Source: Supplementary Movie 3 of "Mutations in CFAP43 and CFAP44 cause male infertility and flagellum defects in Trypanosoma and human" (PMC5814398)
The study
The authors look for genes behind a form of human male infertility with abnormal sperm flagella, and study two candidates, CFAP43 and CFAP44, in patients' sperm, in knockout mice and in the flagellated protozoan Trypanosoma brucei, where they lower each protein by tetracycline-inducible RNA interference.

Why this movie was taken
It is the untreated reference for the trypanosome RNAi movies. It shows live bloodstream-form T. brucei of the parental (wild-type) line, with no RNAi against either gene. It is a single grey-scale field of unlabelled cells that looks like phase contrast (the method is not stated), so no colour or marker reports anything. Scale bar 10 µm. There are 100 frames; the frame interval and total duration are not given, and no clock is printed. The identification rests on the file's caption and order; no label in the frames names the cell line, so a mix-up with one of the RNAi movies cannot be fully excluded.

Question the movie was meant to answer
How do the flagellum and cell body of parental bloodstream-form trypanosomes move, and do the cells change position?

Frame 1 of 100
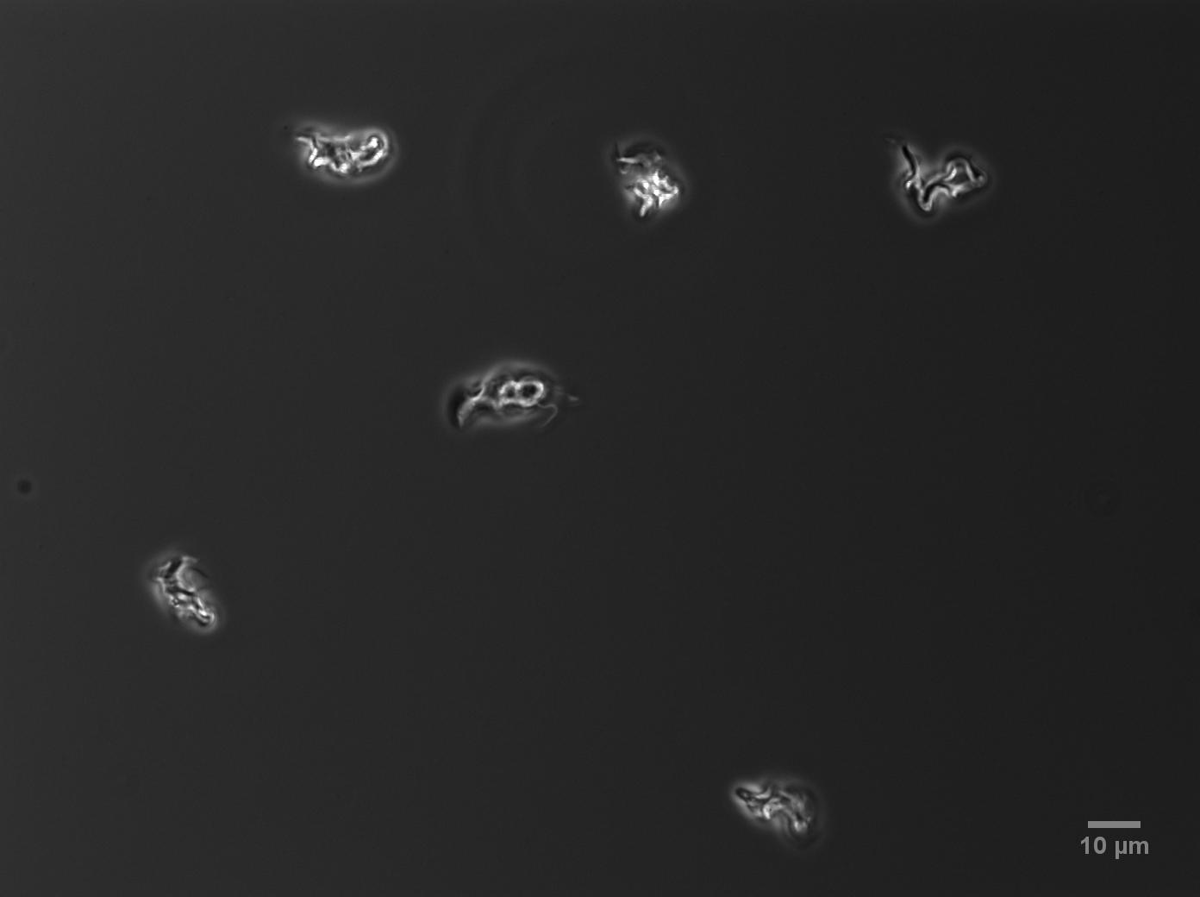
These six bloodstream-form trypanosome bodies are driven by attached flagella, and several probably carry more than one. From other work, a normal cell has one flagellum that leaves a pocket near the posterior end and runs forward attached along the body to a short free anterior tip. It contains a 9+2 axoneme and a paraflagellar rod. Dynein arms slide the doublets to make bends, usually travelling tip to base, which pull the cell flagellum-first; base-to-tip waves reorient it (PMC9536576). Because the flagellum is attached, each bend also deforms the body and its elastic microtubule corset. CFAP43 and CFAP44 lie between doublets 5–6 and the rod, and their loss disturbs the beat (PMC6398242).

The caption calls these cells parental, but they do not look like simple spindles. Each is a broad mass roughly 15–20 µm long with several side-by-side strands, and the central one has two fine processes at one end, probably two free flagellar tips. In one of the paper's companion trypanosome movies most cells are single slender spindles with about 60% of this cell area. Cells late in division, or knockdown cells that fail to divide, would look like this, so the line's identity is doubtful. One frame cannot show wave direction or whether the cells travel.

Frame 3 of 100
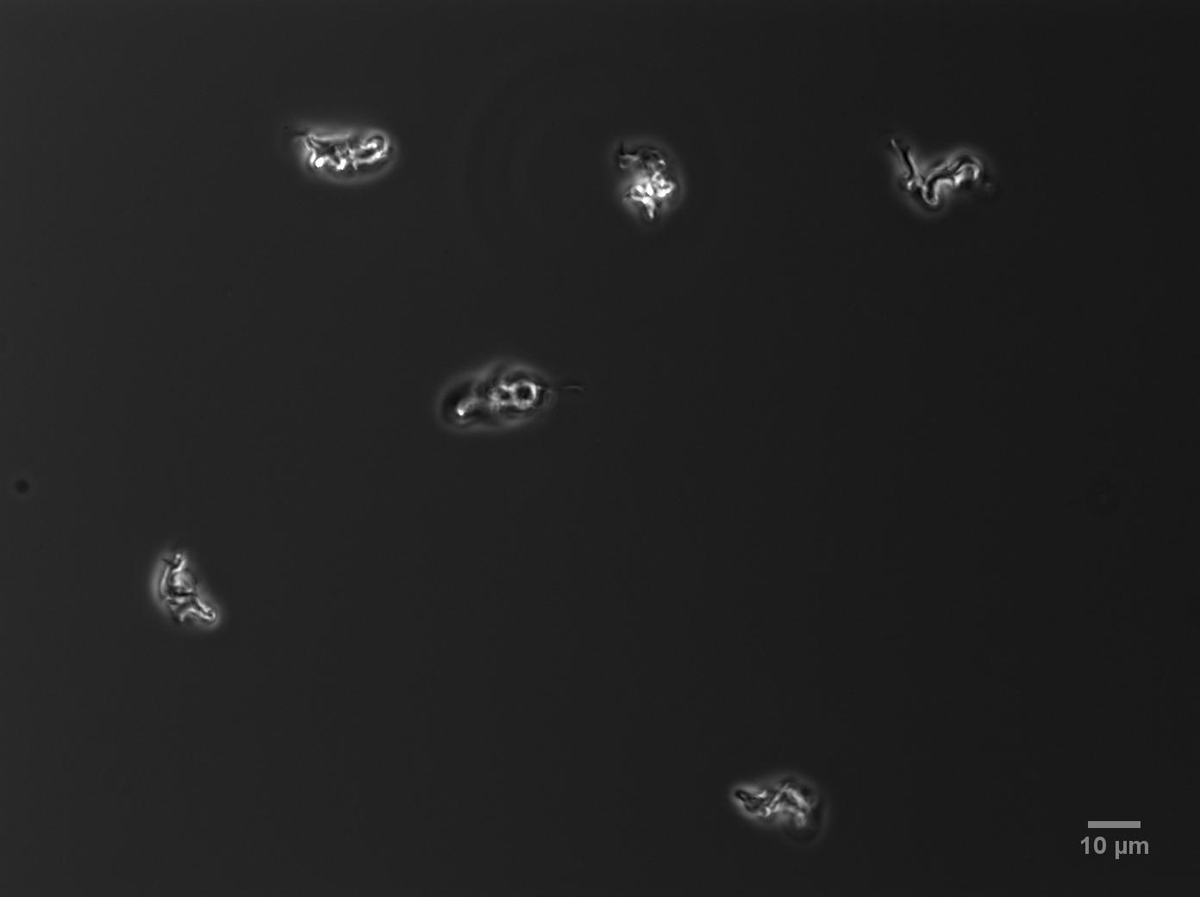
The flagella are actively bending these cells, but over three frames the work goes into reshaping the bodies, with hardly any travel. In the lower-left cell the compact folds open into a curved body with a separate kinked end, and the V-shaped cell keeps its long arm while the loop at its opposite end flattens into a zigzag. Dynein-driven sliding in the attached axoneme probably makes these bends, and the elastic corset lets the body follow.

The central cell moves its fine processes most clearly: two show at first, one then lies out straight for several micrometres while the other stays hooked, and finally only the straight one is visible. The hooked one may have swung out of focus or behind the body. Two processes at one end favour two flagella in a dividing cell, though this is unproven.

Cell positions shift by about a micrometre or two at most, too little to separate swimming from drift. Wave direction is still unresolved.

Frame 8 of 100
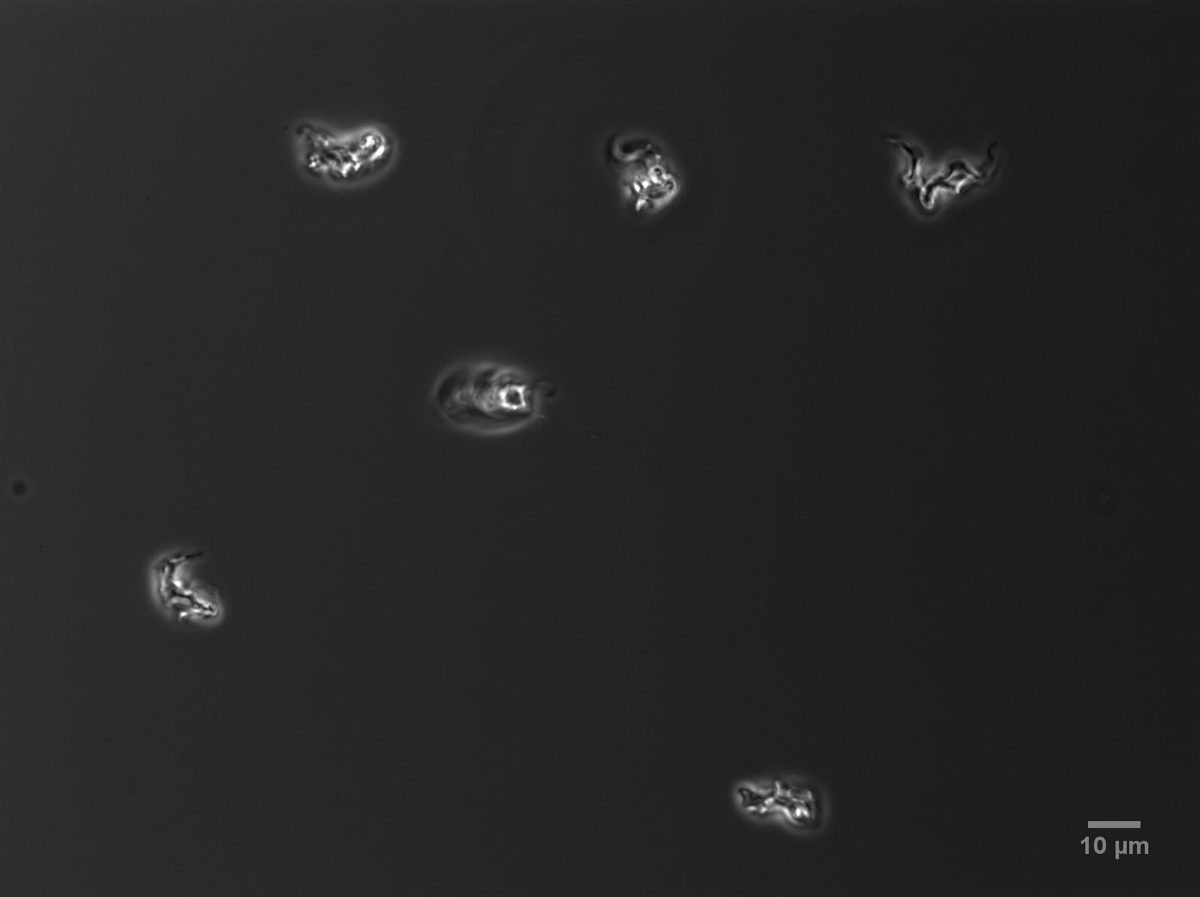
The flagella keep reshaping these cells, while each stays within about 2 µm of where it was, so beating is still not becoming rapid directed travel. The lower-left cell straightens and then curves into a C with a fine tip at one end. The upper-middle cell curls its process into a broad hook.

The central cell's straight process shortens and ends as a small hook, while the opposite part of the body blurs. The cell is therefore probably tilting through the focal plane as its flagellum bends, and the process need not have shortened.

The V-shaped cell opens its zigzag arm and ends with a thin tip at both ends. These could be a free flagellar tip and the tapered posterior end, or two flagella on daughters still joined at their posterior ends.

In other work, wild-type trypanosomes mostly swim persistently and tumble only at intervals, when the beat switches to an asymmetric base-to-tip wave, whereas mutants of the nexin–dynein regulatory complex tumble almost continuously (PMC9536576). Reshaping without progress in all six cells is therefore more than ordinary tumbling would predict, although crowded or joined flagella pulling against one another could also cause it. Wave direction remains unresolved.

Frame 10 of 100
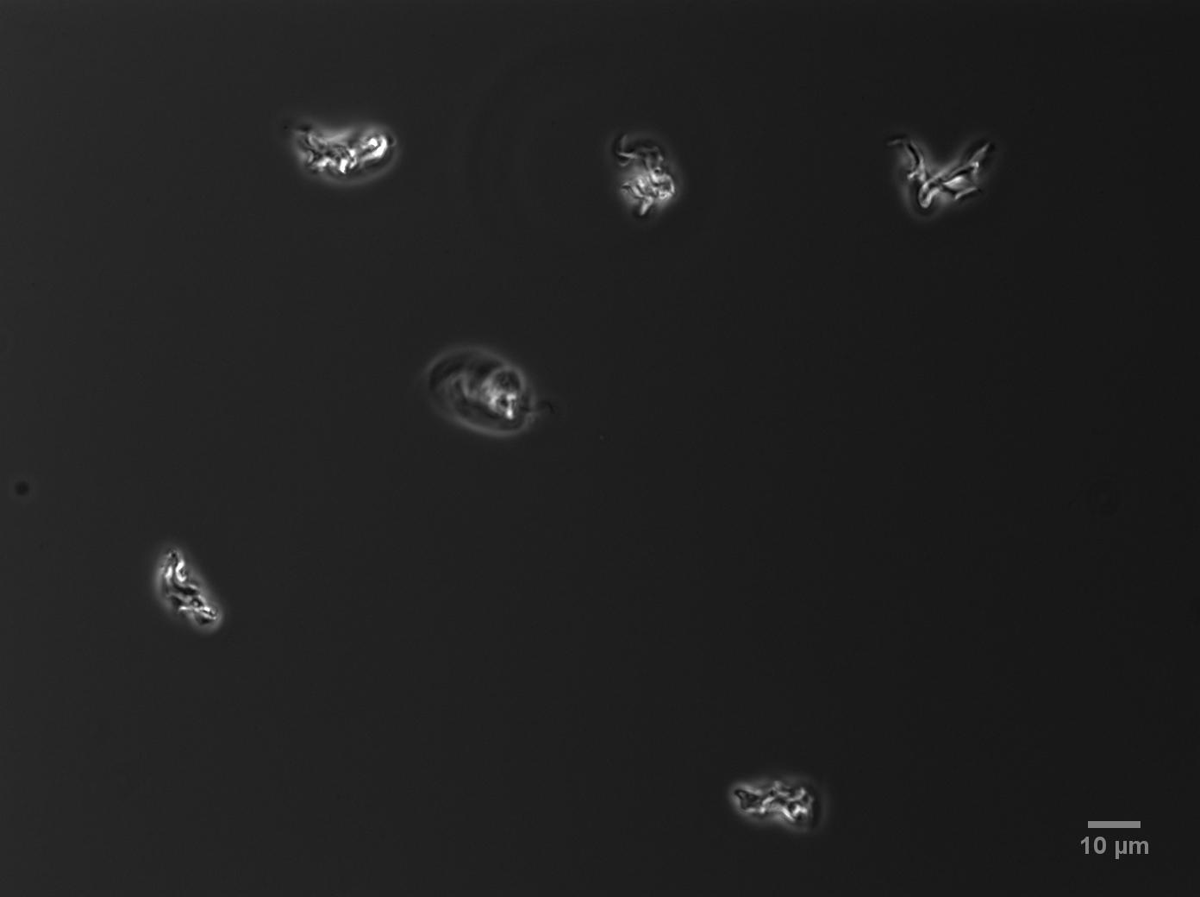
The flagella go on bending and turning these cells with little net travel, and some parts of a cell move much more than others. The V-shaped cell shows this best: one arm keeps its shape, while the other rounds its thin tip into a fold and then straightens, with a second process now projecting from its side. Such uneven activity suggests the quiet arm is the tapered posterior end, and it weakens my earlier alternative of two joined daughters, each with an active flagellum. The fork could still be a second flagellum or a folded stretch of body.

The lower-left cell shortens its outstretched tip and then closes from a C into a compact spindle, probably because a strong flagellar bend folds the flexible anterior end back against the body.

The central cell pivots by roughly 20° while its hooked process extends and retracts from view. Its centre shifts only about 2 µm, which suits reorientation or tumbling better than swimming. Wave direction remains unresolved.

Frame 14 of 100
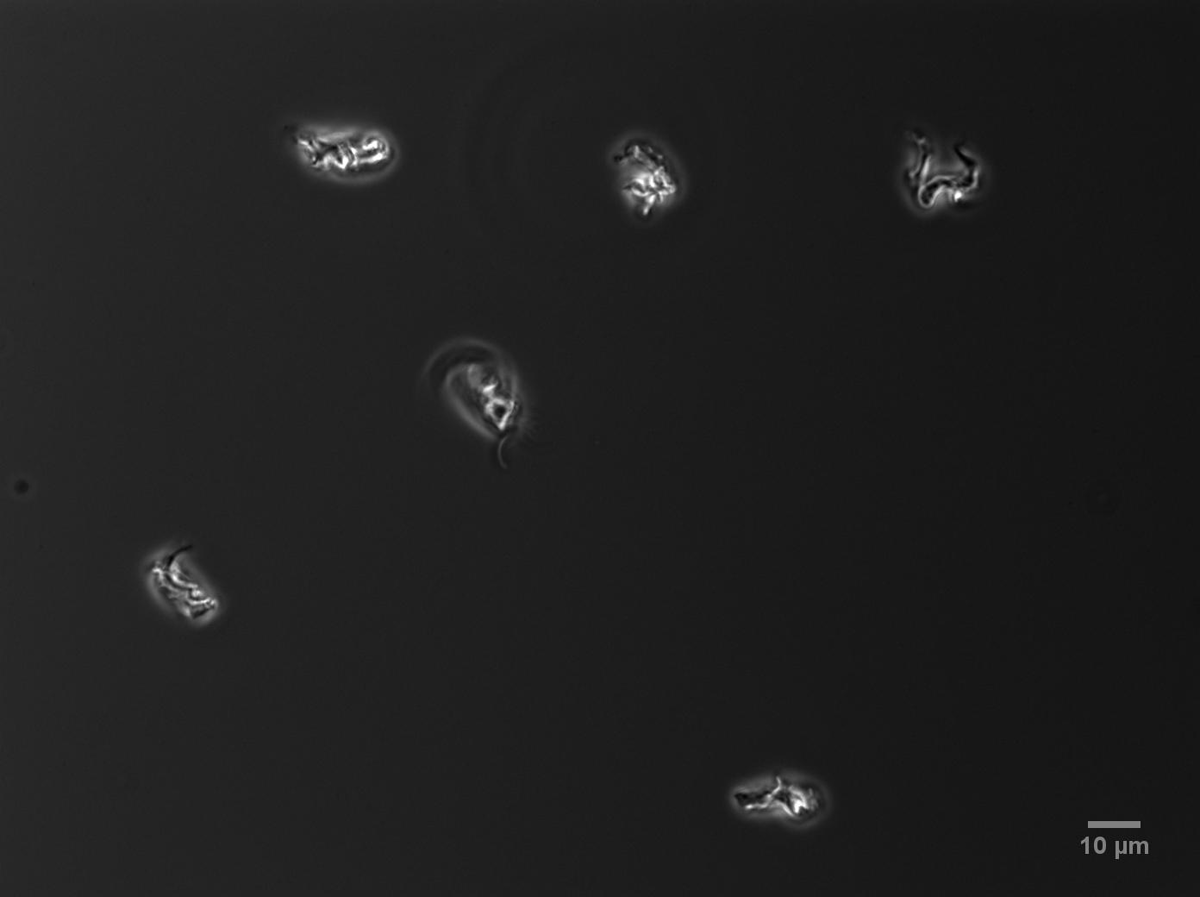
The central cell is turning on the spot, probably because its flagellum is beating unevenly and producing torque without much thrust. Its fine process sweeps about 80° in one direction, and the body's long axis follows by about 30–40°, while the centre moves by only a micrometre or so. Because the process bends as well as turning with the body, an actively beating free flagellar tip is likely. Continued tilt through focus could exaggerate the body's rotation.

The lower-left cell re-extends a thin end from its compact spindle, which supports my guess that this flexible end had been folded back.

In the V-shaped cell the forked arm folds upward into a U and then hooks. The arm I called quiet also flips its tip between outward and upright, so I withdraw that arm's assignment as the passive posterior end; joined daughters remain possible.

All six cells hold their places within roughly 2 µm. Wave direction remains unresolved.

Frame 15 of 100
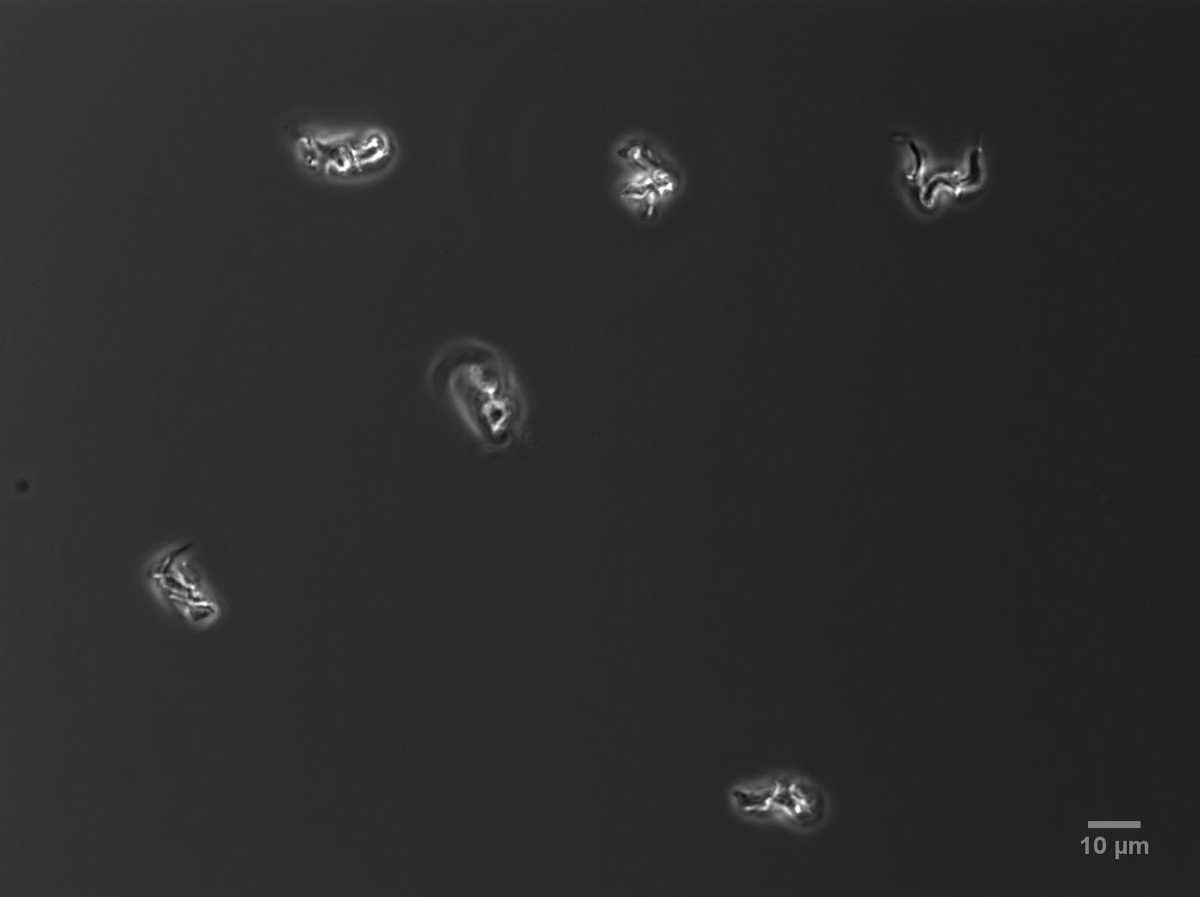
The flagella change the cells' shape within a single frame, while the bodies they are attached to stay in place. The central cell shows this best. Its free process, about 6 µm long at the previous frame, is gone, leaving only a faint curl against that end of the body, whose position and long axis barely change. Whole-cell tilt therefore explains the loss poorly; more likely the thin tip bent back or swung out of focus by its own beat, while the bulkier body, facing more viscous drag, lagged behind.

The V-shaped cell moves both ends at once: one tip flips outward and the opposite hook straightens upright, while the zigzag between them persists. This keeps two active flagella on joined daughters possible. The upper-middle cell opens a notch in its folded body.

Changes this large per frame suggest the beat is undersampled, so the central process's one-way sweep in my last note may not have been continuous. Wave direction is unresolved, and no cell travels.

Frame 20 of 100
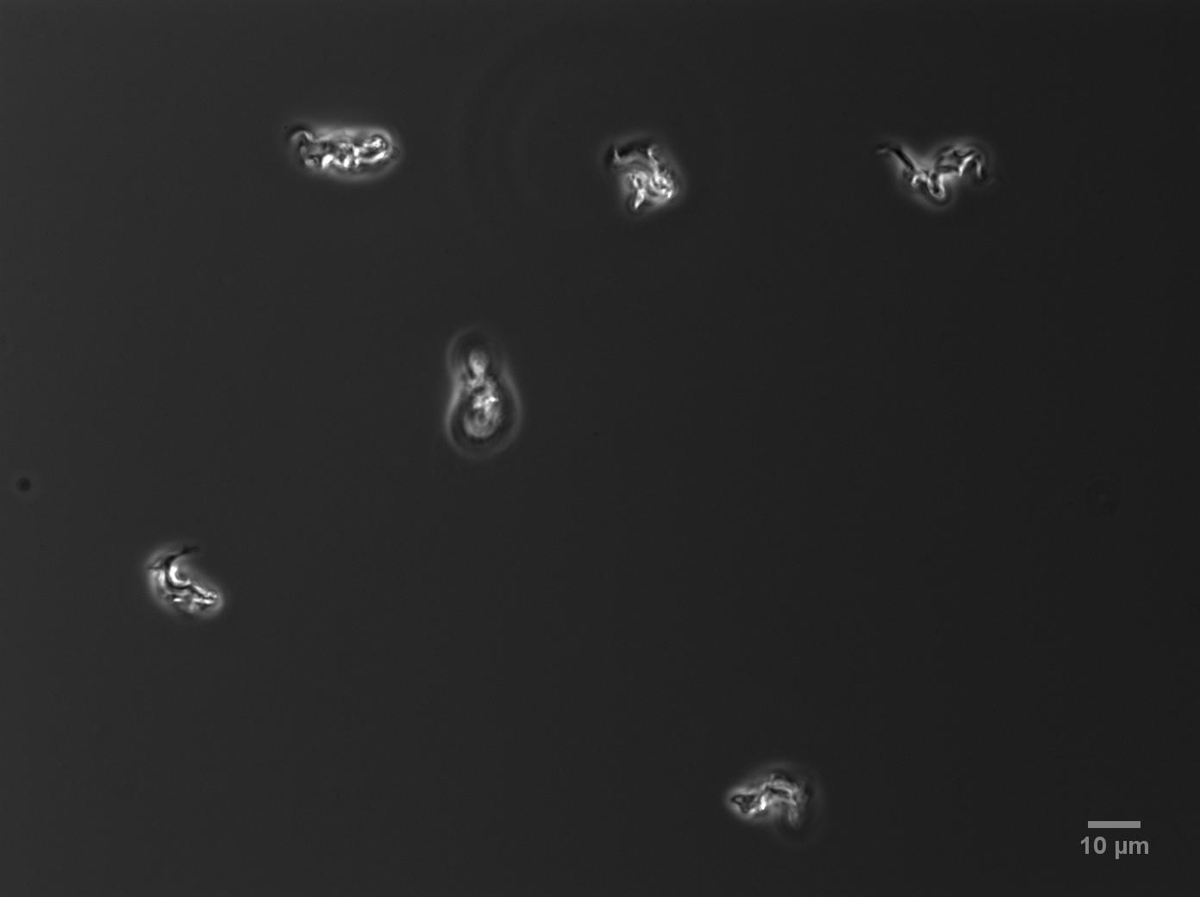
The flagella are still bending these cells nearly in place, and several bends now develop in order from frame to frame, so part of the shape change is slow enough to follow. One arm of the V-shaped cell swings from upright to outward and then curls down into a hook, while the other arm straightens. The folded middle keeps its shape but creeps about 2 µm over these frames, so it is not stuck to the glass; a stiff fold between two beating arms fits daughters joined there, each with its own flagellum. The lower-left cell deepens steadily from a spindle into a C, probably as a sustained flagellar bend curves the attached body.

The central cell turns roughly 20° more and becomes blurred and figure-eight shaped, so it is probably tilting or moving out of the focal plane. Its fine process briefly reappears faintly, then fades. I was therefore too quick to play down whole-cell tilt in my last note.

No cell travels more than about 2 µm, and wave direction remains unresolved.

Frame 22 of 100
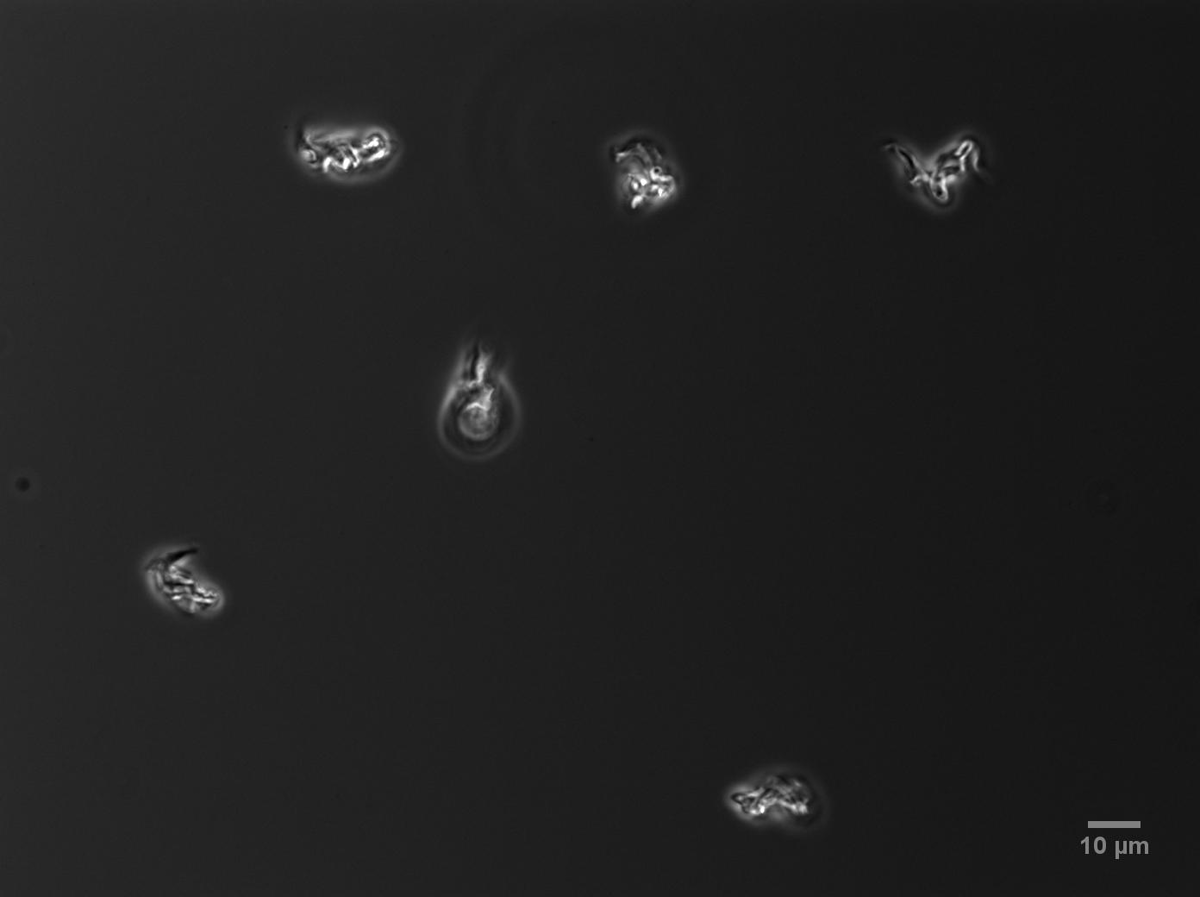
The central cell is probably tipping end over end through the focal plane. Its rounded end broadens into a blurred, ringed disc, while the opposite end sharpens from a soft knob into a narrow neck with a fine process along it. Opposite focus changes at the two ends fit rotation better than the whole cell rising or sinking. Its flagellum probably supplies the torque, though passive turning is possible, and the rounded end need not mean the cell is rounding up.

The V-shaped cell rounds one hook and then raises that arm into a narrow loop with its thin tip folded back, while its other arm and central fold change less. The bend may have moved along that arm, but two steps cannot show wave direction.

The lower-left cell swings its thin end up and back outward as the clear hollow of its C fills in, so the bend I called sustained was short-lived. No cell swims off in these three frames, but displacement is accumulating: the lower-left cell and the V-shaped cell's fold now lie 2–3 µm from where they began.

